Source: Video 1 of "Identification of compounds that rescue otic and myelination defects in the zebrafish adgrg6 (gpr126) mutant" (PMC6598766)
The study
Adgrg6 is an adhesion G protein-coupled receptor with roles in the inner ear and in peripheral myelination. The authors compare weak and strong adgrg6 mutant alleles and screen small molecules on whole mutant embryos, using gene expression in the ear and nerves as the readout.

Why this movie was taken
It is the control recording for a comparison with an adgrg6 mutant ear, filmed separately. It shows the left inner ear of a living, anaesthetised, phenotypically wild-type sibling embryo mounted in agarose. A transgene expresses GFP throughout the otic epithelium (shown in grey; bright = GFP). Dorsal view, anterior to the top, one panel. The caption says the anterior, lateral and posterior epithelial projections are shown, with the anterior one partly out of view; such projections prefigure the semicircular canal ducts. Light-sheet microscopy; each image is a maximum intensity projection of selected slices spanning about 6 µm, one every 10 min for 900 min (about 55-70 h post fertilisation). The file repeats images (272 frames, about 90 distinct). Scale bar 20 µm.

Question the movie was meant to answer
How do the epithelial projections in a wild-type ear change in shape and position over this period, and how do they behave relative to one another?

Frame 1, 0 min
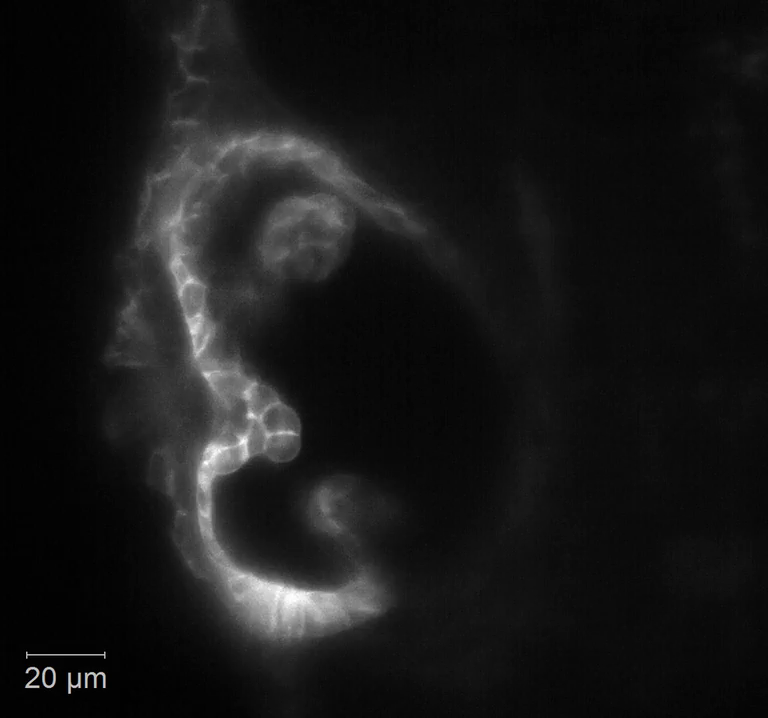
The otic vesicle is a fluid-filled epithelial sac being partitioned into the semicircular canals, which will sense head rotation. In zebrafish, pockets of its wall push into the lumen as projections, each an epithelial sheet around an acellular core of extracellular matrix. Earlier work shows that matrix rich in hyaluronan, made by the epithelium, helps drive this outgrowth. Anterior, posterior and ventral projections normally fuse in sequence with matching bulges of the lateral projection [PMC9458858], forming pillars around which the canal lumens run. Adgrg6 is needed for this: in strong mutants, projections keep growing without fusing and matrix genes stay on. This sibling therefore sets the normal timing of growth, contact and fusion.

At the start, the projections are out but none visibly touch in this slab. The lateral projection is a blunt bud reaching roughly 25 µm from the lateral wall, tipped by rounded cells with GFP-bright borders; this is probably its posterior bulge. The anterior projection appears as an isolated disc of cells, probably because the thin slab cuts across it away from its base. Faint, unfocused GFP lies between this disc and the lateral wall, probably the lateral projection's anterior bulge at another level, so this slab cannot rule out anterior contact already. The posterior projection is faint and mostly out of plane, its tip some 10–15 µm from the lateral bud. The thick posterior wall, with its tall, closely packed cells, may be a sensory patch, probably the posterior crista.

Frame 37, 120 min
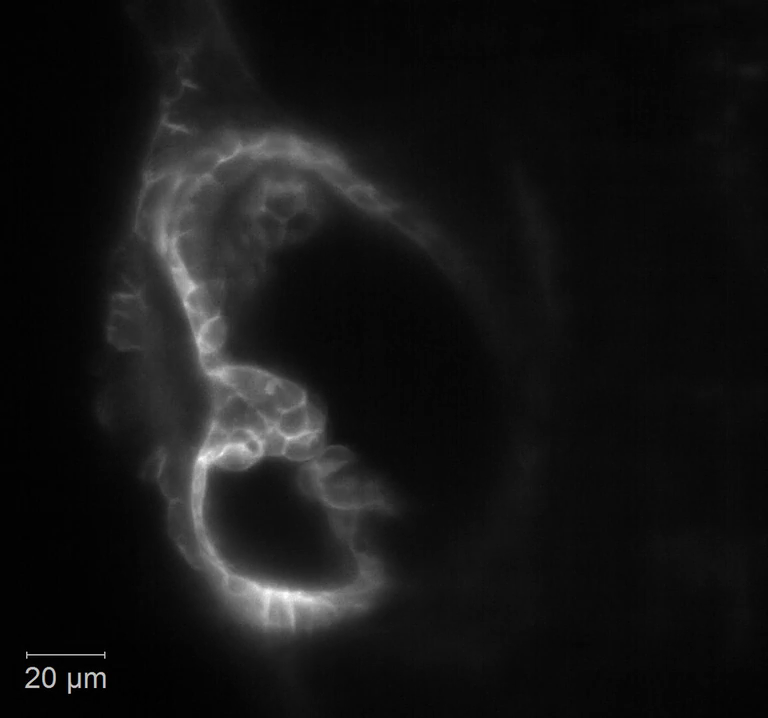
The lateral and posterior projections grow toward each other and appear to meet by 120 min, the first step toward the pillar that will separate canal lumens. The lateral projection extends only about 5–7 µm and also broadens, its anterior face smoothing into a continuous sheet. The posterior tip advances anteriorly and comes into clearer view, so both sides close the gap. A narrow space still separates them at 100 min; 20 min later, rounded cells at the two tips abut. Matrix accumulating in the cores probably pushes the epithelium outward, though matrix is not labelled here. Separate cell outlines remain at the junction, so this is apposition, not yet demonstrated fusion, and a 6 µm projection could hide a small gap.

Together with the wall, the two projections now ring a pocket of lumen, likely the future posterior canal. The anterior projection's disc shifts anterolaterally, enlarging until about 60 min and then shrinking, which suggests that it is moving through the slab rather than regressing. By 120 min, faint elongated cells appear between the disc and the lateral wall, probably the edge of an anterior bulge mostly outside the slab, so an anterior contact may already exist there. One cell in the anterior wall rounds up at about 50–60 min and is no longer round by 80 min, probably a division, though no daughters are resolved.

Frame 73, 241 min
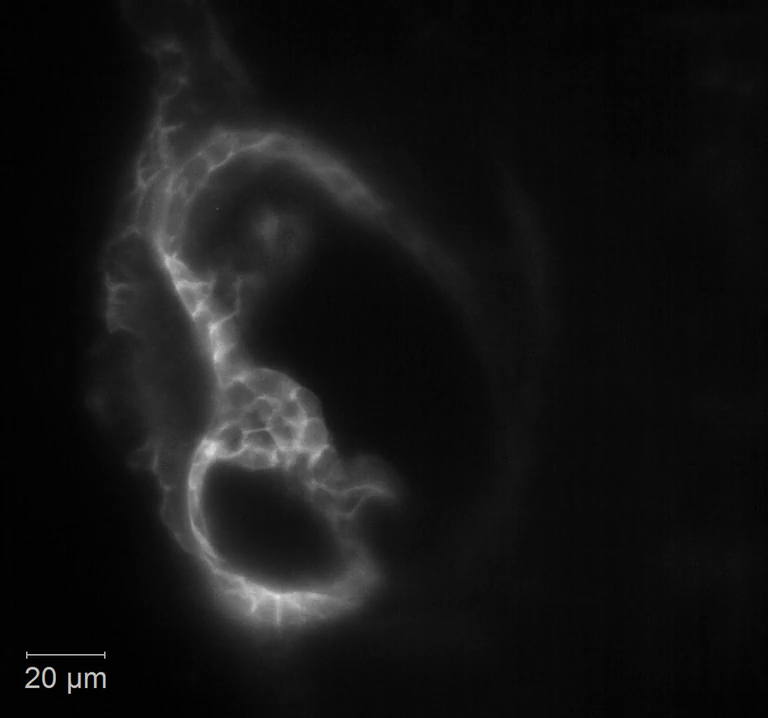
The lateral and posterior projections have stopped advancing and are consolidating their contact, as expected if growth gives way to adhesion once they meet. The lateral tip gains almost no length over two hours, yet the contact persists. The rounded cells that abutted at 120 min give way, mostly after 200 min, to angular, stretched cells whose borders run continuously from one projection into the other. This supports lasting adhesion and remodelling toward a pillar, probably under tension through new junctions, but GFP cannot show whether the two matrix cores have joined. The posterior lumen pocket stays open as an oval of nearly constant size.

The lateral projection's face now shows a mesh of smaller polygonal outlines; cells may be rearranging, or the slab may be grazing the epithelium. Anteriorly, faint elongated cells reach from near the lateral wall to the anterior projection's disc at about 130–160 min. They suggest a link between an anterior bulge of the lateral projection and the anterior projection, just outside the slab. Wall cells then rise into the lumen beside it from about 180 min, with thin borders reaching inward by 241 min, probably the same bulge entering the slab. The anterior projection itself blurs and fades, consistent with leaving focus.

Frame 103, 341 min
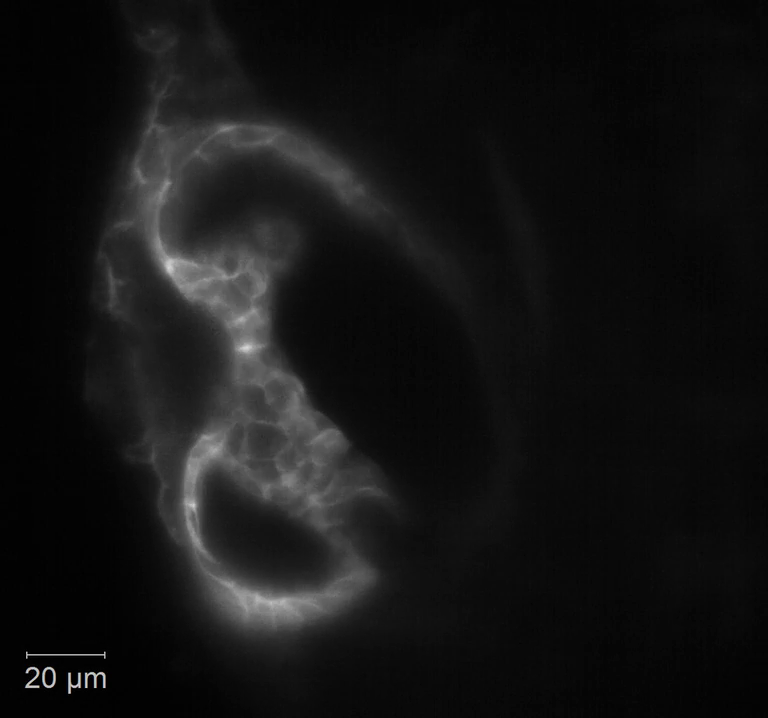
The lateral projection is now engaged at two sites: it consolidates its junction with the posterior projection, while its anterior bulge comes clearly into view beside the anterior projection. The wall cells that began rising at 180 min thicken steadily into a multicellular bulge, its lumenal edge advancing roughly 7 µm. The lateral projection is known to form such bulges, the anterior one reported even at 48 hpf in a mutant whose posterior and ventral bulges are delayed [PMC9458858]. The bulge seen here may therefore be older tissue entering the slab as much as new growth. By 341 min it lies against the anterior projection's blurred outline, but this slab cannot date their contact because that projection is out of focus.

Between the two bulges, the wall's matrix side bows about 5 µm into the lumen and the dark space behind it widens, as expected if matrix is accumulating there, though tissue moving through the slab could contribute.

Posteriorly, from about 274 min, the notch between the joined projections fills with cells, making a broad oblique bridge. The adjoining lumen pocket stays open but is flattened by the bridge, its short axis falling from about 20 to 16 µm. The junction therefore persists and widens, probably through cell rearrangement, although core fusion remains unproven.

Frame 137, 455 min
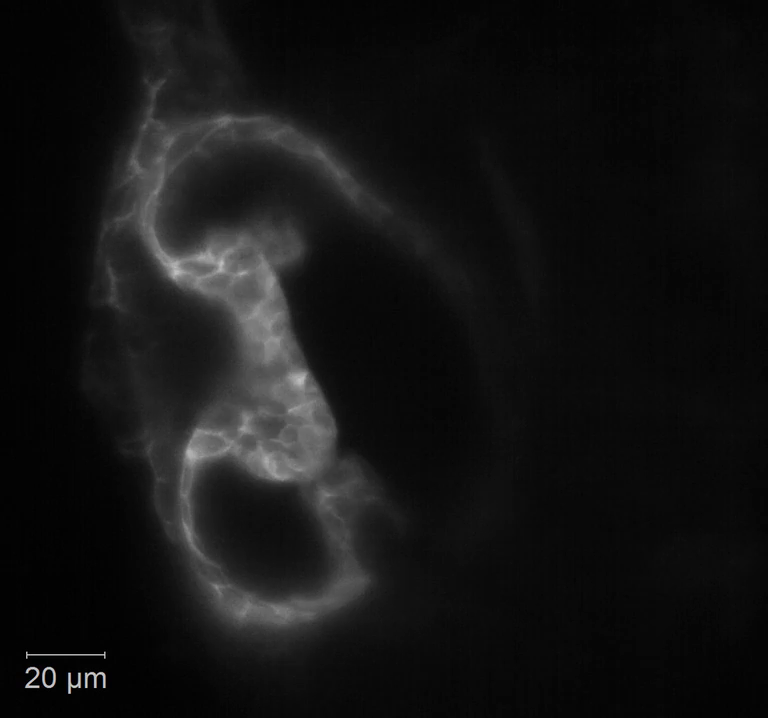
The lateral projection is changing from two bulges joined by a narrow waist into one broad epithelial sheet facing the central lumen. The bright-bordered waist persists to about 378 min, then fills out, and by 455 min its lumenal face has advanced roughly 5 µm and become smooth and convex. The matrix-side face follows by about 3 µm, so the epithelium thickens there only slightly; cells may be rearranging or crowding in, or the slab may be cutting the sheet obliquely.

Posteriorly, the broad bridge resolves into two domains. From about 435 min, a compact, rounded lobe of the lateral projection is set off by a notch from the dimmer posterior projection, and the pocket enlarges and rounds up. The two still touch at a narrow neck, so the widening of the junction has not continued; remodelling, partial separation or a shift in optical level could explain this.

Anteriorly, the bulge stays against the anterior projection. Their outlines increasingly merge, making contact more likely, but blur still prevents calling fusion.

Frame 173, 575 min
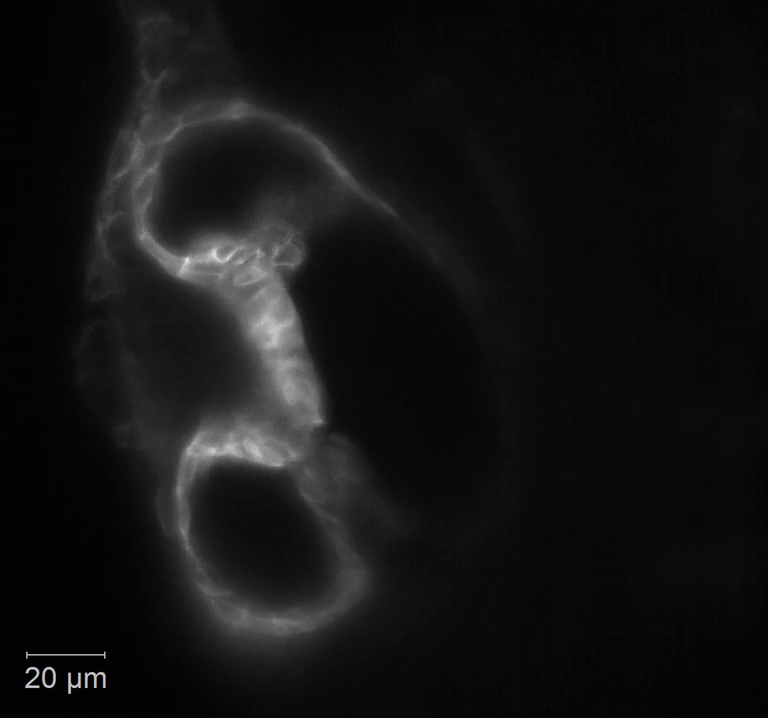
The posterior junction is reorganising from a solid cell cluster into something more like a pillar. The lateral projection's rounded posterior lobe loses its packed polygonal cells, gradually from about 495 min. By 575 min, a sheet of cells set side by side faces the central lumen, and a thinner bright layer lines the posterior pocket. Between them, the dim matrix side narrows toward the posterior projection, as expected if cells are clearing from the junction so that the two cores can join. This makes the partial separation I considered at 455 min less likely, but a change in slab level could also remove the cluster, and core continuity is not resolved.

The posterior lumen pocket grows by about a quarter in area, gaining roughly 3 µm along the anterior–posterior axis. Its posterior wall moves back while its anterior margin stays in place, so the canal space widens away from the junction.

Anteriorly, rounded cells of the anterior projection sharpen from about 495 min and abut the lateral bulge by 575 min, where bulge cells become elongated and lie obliquely side by side. Contact there is now well supported, though separate outlines still argue against calling it fusion.

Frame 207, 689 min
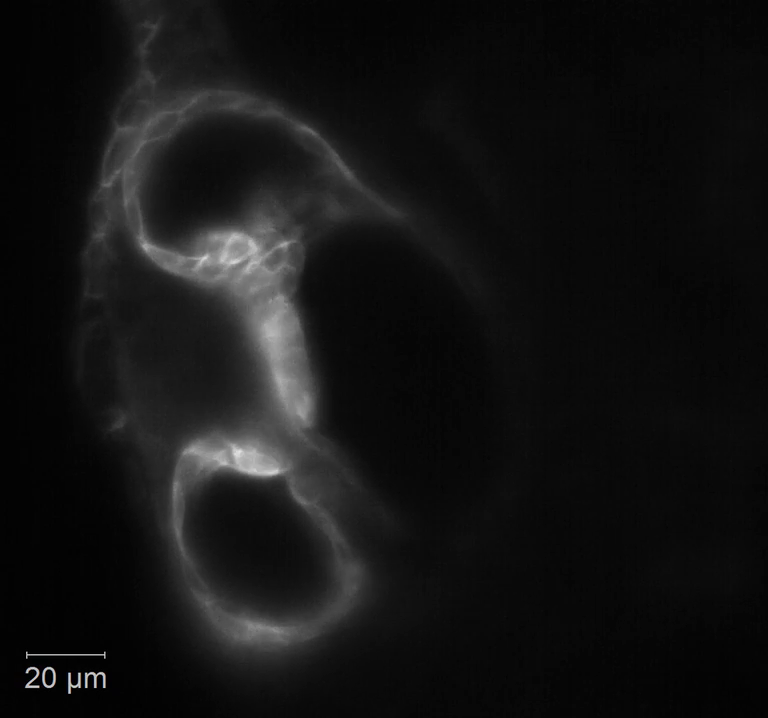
The posterior junction now looks like a pillar, and the anterior junction is beginning the remodelling seen posteriorly before 241 min. Posteriorly, the lumenal sheet of the lateral projection thins by a few micrometres and straightens, while the cells capping the posterior pocket compact and move back about 2–3 µm. A wider dim gap opens between them, leading from the lateral matrix space into the posterior projection, and the notch on the central-lumen side smooths into a nearly continuous oblique border. This strengthens the case that the epithelia have fused and the matrix cores joined, though without a matrix label it stays an inference.

Anteriorly, the rounded tip cells still have distinct outlines to about 612 min. From about 632 min they become angular, and by 689 min straight borders, probably tensed junctions, run across the contact. Cells remain packed there, so adhesion is likely but core fusion is not shown. The posterior pocket keeps its size and shape but shifts back together with its cap, suggesting that the pillar base broadens without squeezing the canal space.

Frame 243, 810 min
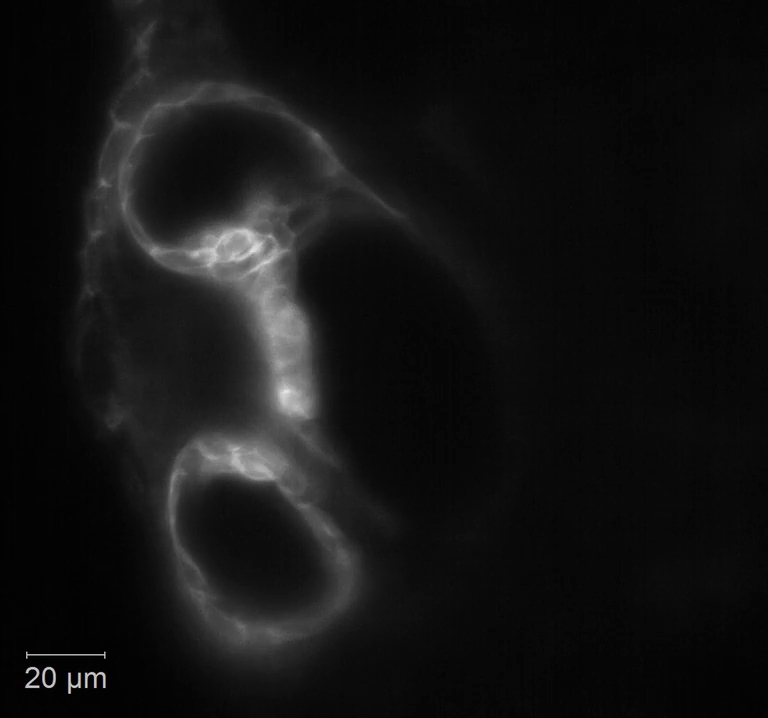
The posterior pillar is holding and smoothing its surfaces, while the anterior junction is still a packed adhesion site. Posteriorly, the dim passage between the lateral projection's lumenal sheet and the pocket's cap stays open throughout. This favours a stable fusion over a transient opening, although core continuity remains inferred. The cap's compact cells become less tightly bunched, and its sharp medial corner gradually rounds into the pocket wall, as expected if the fused epithelium is relaxing into a canal lining. In the lumenal sheet, cells become more distinct and slightly bulging, with a rounded cell at the posterior end from about 719 min, so the sheet is still remodelling.

Anteriorly, bright oval and angular cells remain crowded at the contact, with no clear gap. From about 719 min, a dim mesh of polygonal cells sharpens on its medial side, within a band that already reached the medial wall of the anterior pocket. These cells probably belong to the anterior projection, either spreading or entering the slab, and with the contact they enclose the anterior canal space.

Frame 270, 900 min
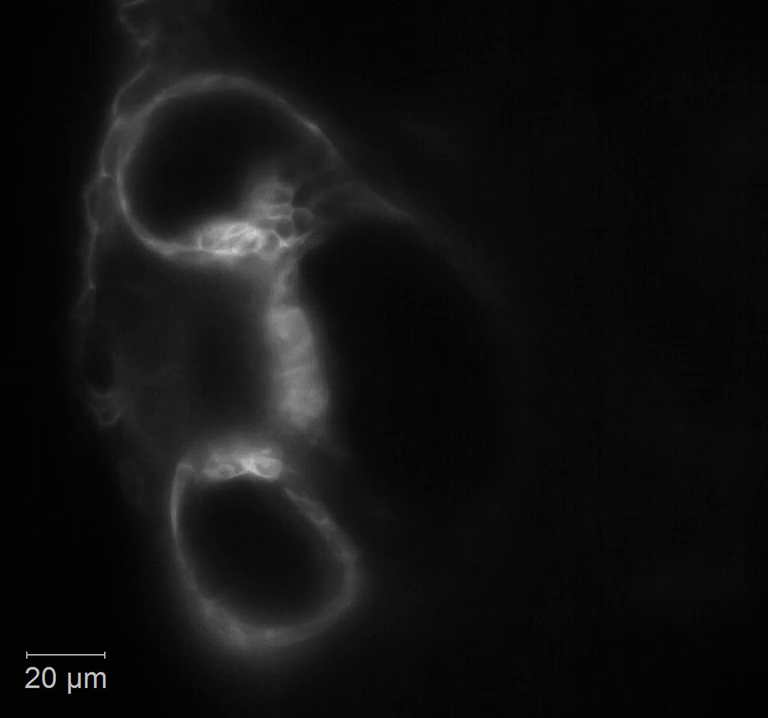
The anterior junction is starting to reorganise as the posterior one did earlier, while the posterior pillar persists. Until about 857 min, packed cells join the lateral projection's lumenal sheet to the anterior contact. By 883–900 min that link is a thin, dim strand, the bright cells form a flattened lens lining the anterior pocket, and small polygonal cells sharpen on their medial side. This fits cells clearing from the contact before the cores join, but the sheet also looks broader and the posterior projection's lumenal border fades, so a slab shift probably contributes and fusion is unproven.

Posteriorly, the dim passage stays open, supporting a lasting connection. Cap cells regroup from about 840 min into a compact row of rounded cells, so my earlier reading of a relaxing cap was premature. In the pocket's posterior wall, one cell rounds up at about 843–853 min and flattens again by about 867 min, probably a division, though no daughters are resolved.

Over the movie, the wild-type projections meet and remodel in place rather than overgrowing past each other. The posterior contact is the first to be seen clearly, but the anterior one may have formed outside the slab, so this view does not give their order.

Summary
The otic epithelium divides one lumen into canals by pushing matrix-filled projections inward, joining them, and then remodelling the joints into pillars. At 0 min the three projections look separate in this slab, but unfocused GFP between the anterior projection and the lateral wall suggests an anterior bulge at another level. The lateral and posterior projections narrow their gap and abut by about 120 min. By 241 min their cell borders run continuously across the contact. Faint cells link the lateral side to the anterior projection at about 130–160 min. From about 180 min the anterior bulge comes into the slab, lying against the anterior projection by 341 min; contact is well supported by 575 min. Meanwhile, the epithelium between the two bulges moves into the lumen and forms one broad sheet by 455 min. Posteriorly, packed cells give way from about 495 min to a dim passage between the lumenal sheet and the pocket's cap. It is clear by 689 min and persists to 900 min, as expected of a pillar with joined cores. Anteriorly, cells remain crowded until about 857 min, then partly reorganise. Fusion is inferred, because matrix is unlabelled and the slab may shift.

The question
The movie answers this partly. Wild-type projections change from apparently separate buds into connected structures. The lateral one transforms most, from a blunt bud (0 min) to a two-bulged form (341 min), then a broad sheet (455 min) that thins and straightens by 689 min. Its posterior contact is seen forming (100–120 min). Its anterior contact becomes clear between 341 and 575 min but may have formed earlier outside the slab, so the order of contacts is not settled. After contact, partners stay together and remodel without growing past each other, unlike the mutant recording, where the touching anterior pair roll around each other; the notch at 455 min leaves brief partial separation possible. The 689 and 900 min frames best support a posterior pillar. Anterior fusion is unresolved, and the anterior and posterior projections' shapes are poorly sampled in this slab.

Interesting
1. Compact, bright cell clusters persist beside both junctions, as the posterior cap and the anterior lens (900 min). They may be cells displaced from the contacts, later spreading into canal lining or being lost. The clusters are clear, their origin is a guess. Photoconverting contact cells and labelling apoptosis would test this.

2. The thick posterior wall at 0 min thins and loses more than half its GFP brightness, mostly by 455 min. Cells may flatten as the canal enlarges, or a tall-celled patch, which I guessed was a crista, may leave the slab. The dimming favours the second, since cristae are especially bright in one otic GFP line [PMC10273346], and a thick bright patch stays in view in the mutant recording. Confidence is low to moderate; whole-volume imaging with a hair-cell marker would decide.

3. The dim space behind the lateral sheet roughly doubles in width, from about 25 to 50 µm, suggesting that matrix swelling continues after posterior contact. Widening is clear in this slab, its cause only moderately likely. Imaging a hyaluronan sensor, then injecting hyaluronidase after contact, would test whether matrix holds the pillar open.

